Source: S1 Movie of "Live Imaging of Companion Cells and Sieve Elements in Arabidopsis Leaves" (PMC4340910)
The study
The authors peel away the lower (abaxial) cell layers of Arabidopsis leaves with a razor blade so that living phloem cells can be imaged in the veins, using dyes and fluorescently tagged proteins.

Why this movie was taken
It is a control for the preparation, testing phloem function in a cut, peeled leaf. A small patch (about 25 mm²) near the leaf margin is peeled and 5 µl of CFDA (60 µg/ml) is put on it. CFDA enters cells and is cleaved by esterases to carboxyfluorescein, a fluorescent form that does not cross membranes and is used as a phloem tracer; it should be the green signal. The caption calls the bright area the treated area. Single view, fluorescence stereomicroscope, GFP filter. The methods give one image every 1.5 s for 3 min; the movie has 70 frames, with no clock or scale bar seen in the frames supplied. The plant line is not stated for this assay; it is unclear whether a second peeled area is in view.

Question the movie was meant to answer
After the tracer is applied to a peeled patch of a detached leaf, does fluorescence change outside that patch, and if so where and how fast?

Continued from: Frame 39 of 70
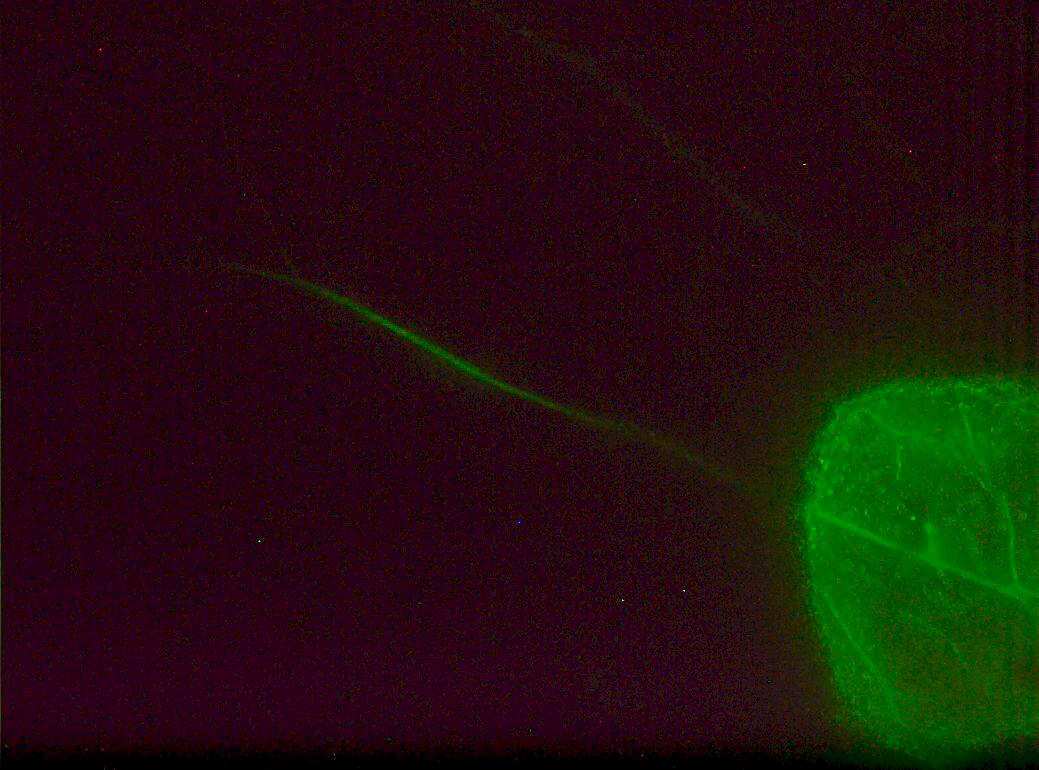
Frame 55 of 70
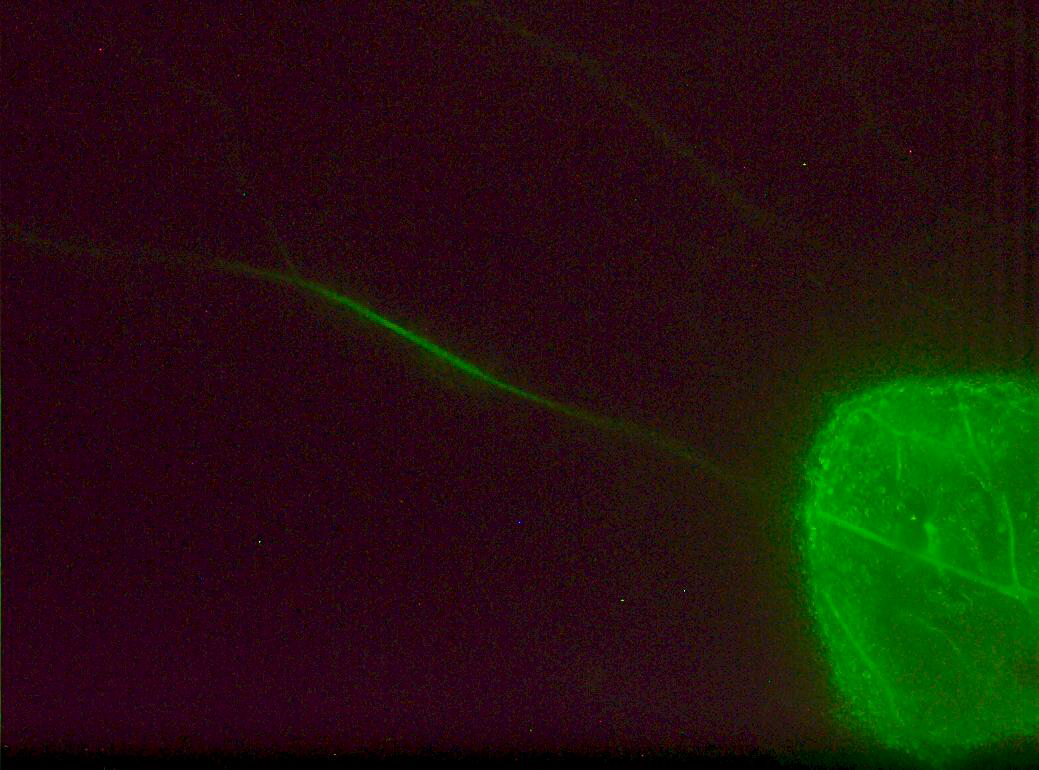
Carboxyfluorescein now labels the first vein to the edge of view, so export did not shut down. The dim stretch beyond the earlier bright end is more than half a patch height long and brightens along most of its length together between frames 39 and 51, not from one end to the other, so its appearance gives no speed. The order in which each stretch first begins to rise is more telling: it runs outward at about 0.3 mm/s near the patch and 0.1 mm/s farther out, if the patch is 5 mm tall, and reaches the edge of view by about frame 40. Tracer had therefore probably passed the apparent stall without stopping, hidden in a dim or deep stretch. Slower flow farther out is possible, which weakens but does not remove falling pressure or partial plugging.

The side branch becomes traceable progressively away from its junction, suggesting tracer entering a connecting vein rather than a tributary bringing it in. Phloem loops could carry it this way, but so could xylem.

The short branch beyond the second vein is clearer and joins the curved line near the patch, its likely source. The patch's lamina brightens while vein contrast stays level, consistent with living cells still cleaving CFDA and replenishing the tracer pool.

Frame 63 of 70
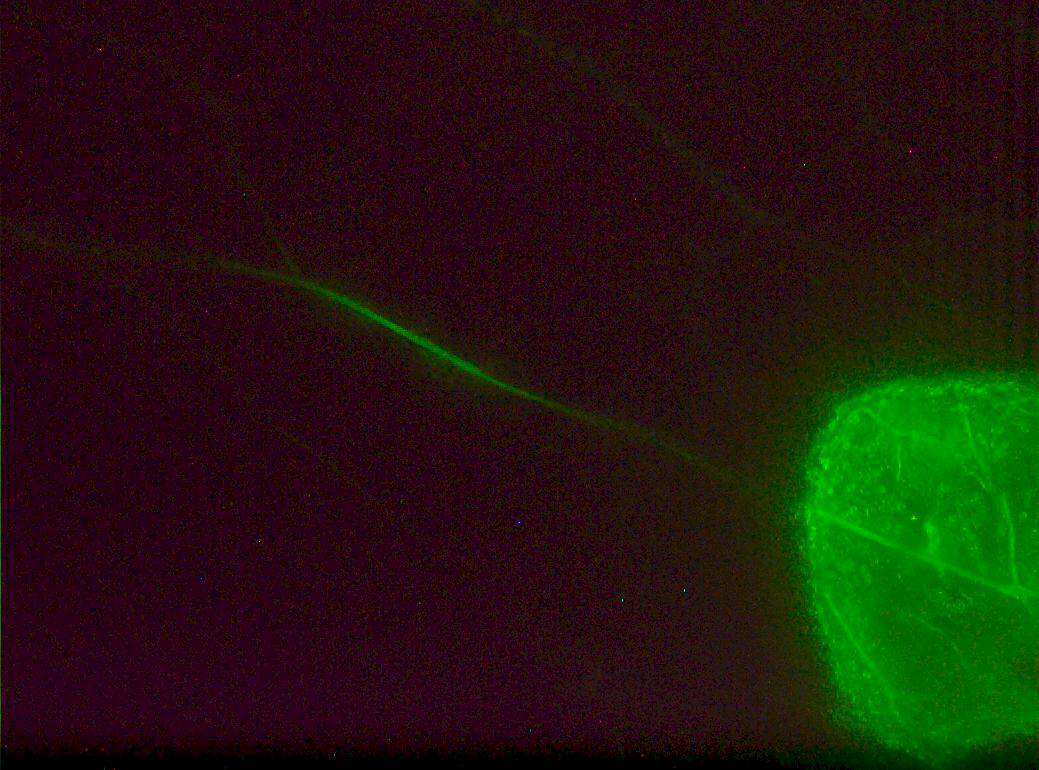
Carboxyfluorescein is now entering more of the leaf's vein network, while its main export route looks close to steady. The first vein remains labelled to the edge of view, with its bright stretch in place and only about 5% brighter, as expected if tracer arrives about as fast as it leaves. Plateau brightness alone could also mean flow has slowed behind a filled vein.

The side branch becomes more continuous away from its junction, supporting spread into connecting veins. On the opposite side of the first vein, another faint line becomes visible from about frame 57 and persists, probably a minor vein. Its signal tends to rise a few frames earlier toward the end that approaches the first vein than at the end nearer the patch, which suggests filling from the first vein; the difference is small and the line is barely above noise. Tissue between these veins stays mostly dark, so tracer is still largely vein-confined. The halo near the patch grows in step with the patch's own brightness, as scattered light would. Xylem is not excluded.

The patch still brightens by nearly a tenth, so esterases are probably still adding to a large tracer reservoir. My speeds assumed 1.5 s per frame; if these 70 frames span the full 3 min, they would be about 40% lower.

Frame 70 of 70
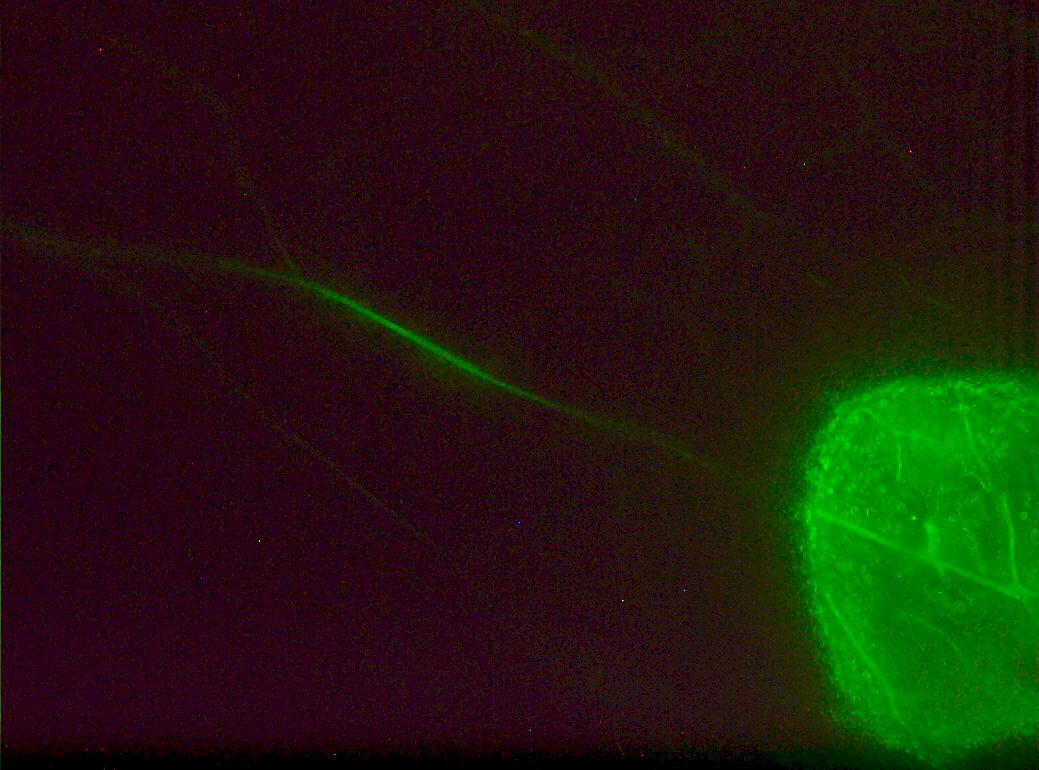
Carboxyfluorescein keeps reaching more of the vein network while the main route holds nearly steady: the first vein gains only a few per cent, and the patch still brightens slowly. The minor vein noticed shortly before frame 60 becomes a long, continuous line, and one end now approaches the first vein near its far end, suggesting a junction. Its stretch nearest the patch became visible last, which favours a connecting vein filled backward from the first vein over a second export path starting at the patch. The order spans only several frames, so this is tentative. The side branch is also more continuous, while the second vein gains nothing clear.

Overall, tracer left the treated patch along veins within the first tens of seconds, probably at 0.1–0.3 mm/s if the patch is 5 mm tall, with most intervening tissue staying dark. Phloem fronts in Arabidopsis shoots have been measured at about 0.07–0.13 mm/s [PMC13154432], so the lower part of this range matches well and the upper part may be inflated by detection or by the assumed scale. That fits phloem still conducting after peeling. Xylem movement is not excluded, and with no unpeeled leaf for comparison, the movie cannot show that flow is normal.

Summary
In leaves, sucrose loading draws water into sieve tubes, and the resulting pressure drives sap along veins. Here, cells in the peeled patch probably cleave CFDA and trap carboxyfluorescein, some of which enters this stream. At 1.5 s per frame, the patch brightened continuously from about frame 2 to the end, with its veins standing out by frame 3 (3 s). Tracer appeared in a vein beyond the patch at about frame 7 (9 s), and in a second vein by frame 11 (15 s). Both veins filled away from the patch. The first vein's visible end advanced at about 0.3 mm/s between frames 11 and 15 (15–21 s), if the patch is 5 mm tall. It seemed to stall between about frames 23 and 39 (33–57 s), but where the vein turns dim; the first rise of signal kept moving outward and reached the edge of view by about frame 40 (59 s), becoming plain there by frame 51 (75 s). A side vein filled outward from about frame 32, and another minor vein became visible from about frame 57 (84 s). Patch lamina was still brightening at the end, probably by continued CFDA uptake and cleavage.

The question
Partly answered. Fluorescence does change outside the patch, mainly along discrete veins: the first from about frame 7, a second by frame 11, and connecting veins later. Most tissue between them stays dark, apart from a halo that rises in step with patch brightness near the border, as scattered light would. The first rise of signal in the first vein moved outward at roughly 0.3 mm/s near the patch and 0.1 mm/s farther out, without a clear stop. These speeds assume a 5 mm patch and 1.5 s frames; 70 frames spread over 3 min would make them about 40% lower. This far exceeds diffusion and is of the order of phloem fronts in Arabidopsis shoots (70–128 µm/s) [PMC13154432], so it fits working phloem. Detection limits blur the front. In soybean stems, carboxyfluorescein loaded through a leaf was seen only in phloem [PMC12407589], but xylem movement is not excluded in this movie, and without an intact-leaf control normal flow is unproven.

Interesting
First, vein contrast within the patch stops growing by about frame 25, while the lamina keeps brightening to the end. Vein cells may load early and then export tracer as fast as they receive it, or dye or glare in overlying lamina may mask further gain. I am fairly sure of the pattern but not its cause. Confocal imaging from before dye addition, and repeating it with phloem export blocked by cooling beyond the patch, would test it.

Second, connecting veins seem to fill away from the first vein: the side branch from its junction (frames 32–55), and, less certainly, the minor vein backward toward the patch (frames 46–70). Tracer may be entering phloem loops rather than following one collecting route; xylem entry or a rising detection limit could mimic this. Confidence is moderate for the branch and low for the minor vein. Colocalising tracer with sieve-element and xylem markers, and photobleaching each vein, would test route and direction.

Third, the exporting vein's brightest stretch stays fixed, with dimmer stretches beside the patch and beyond it (frames 39 and 70), and the apparent stall coincides with the outer boundary. Vein depth probably explains both; local tracer retention is possible but less likely. Confidence is moderate for the stall being apparent and low for its cause. Optical sections and a washout after removing CFDA would separate them.

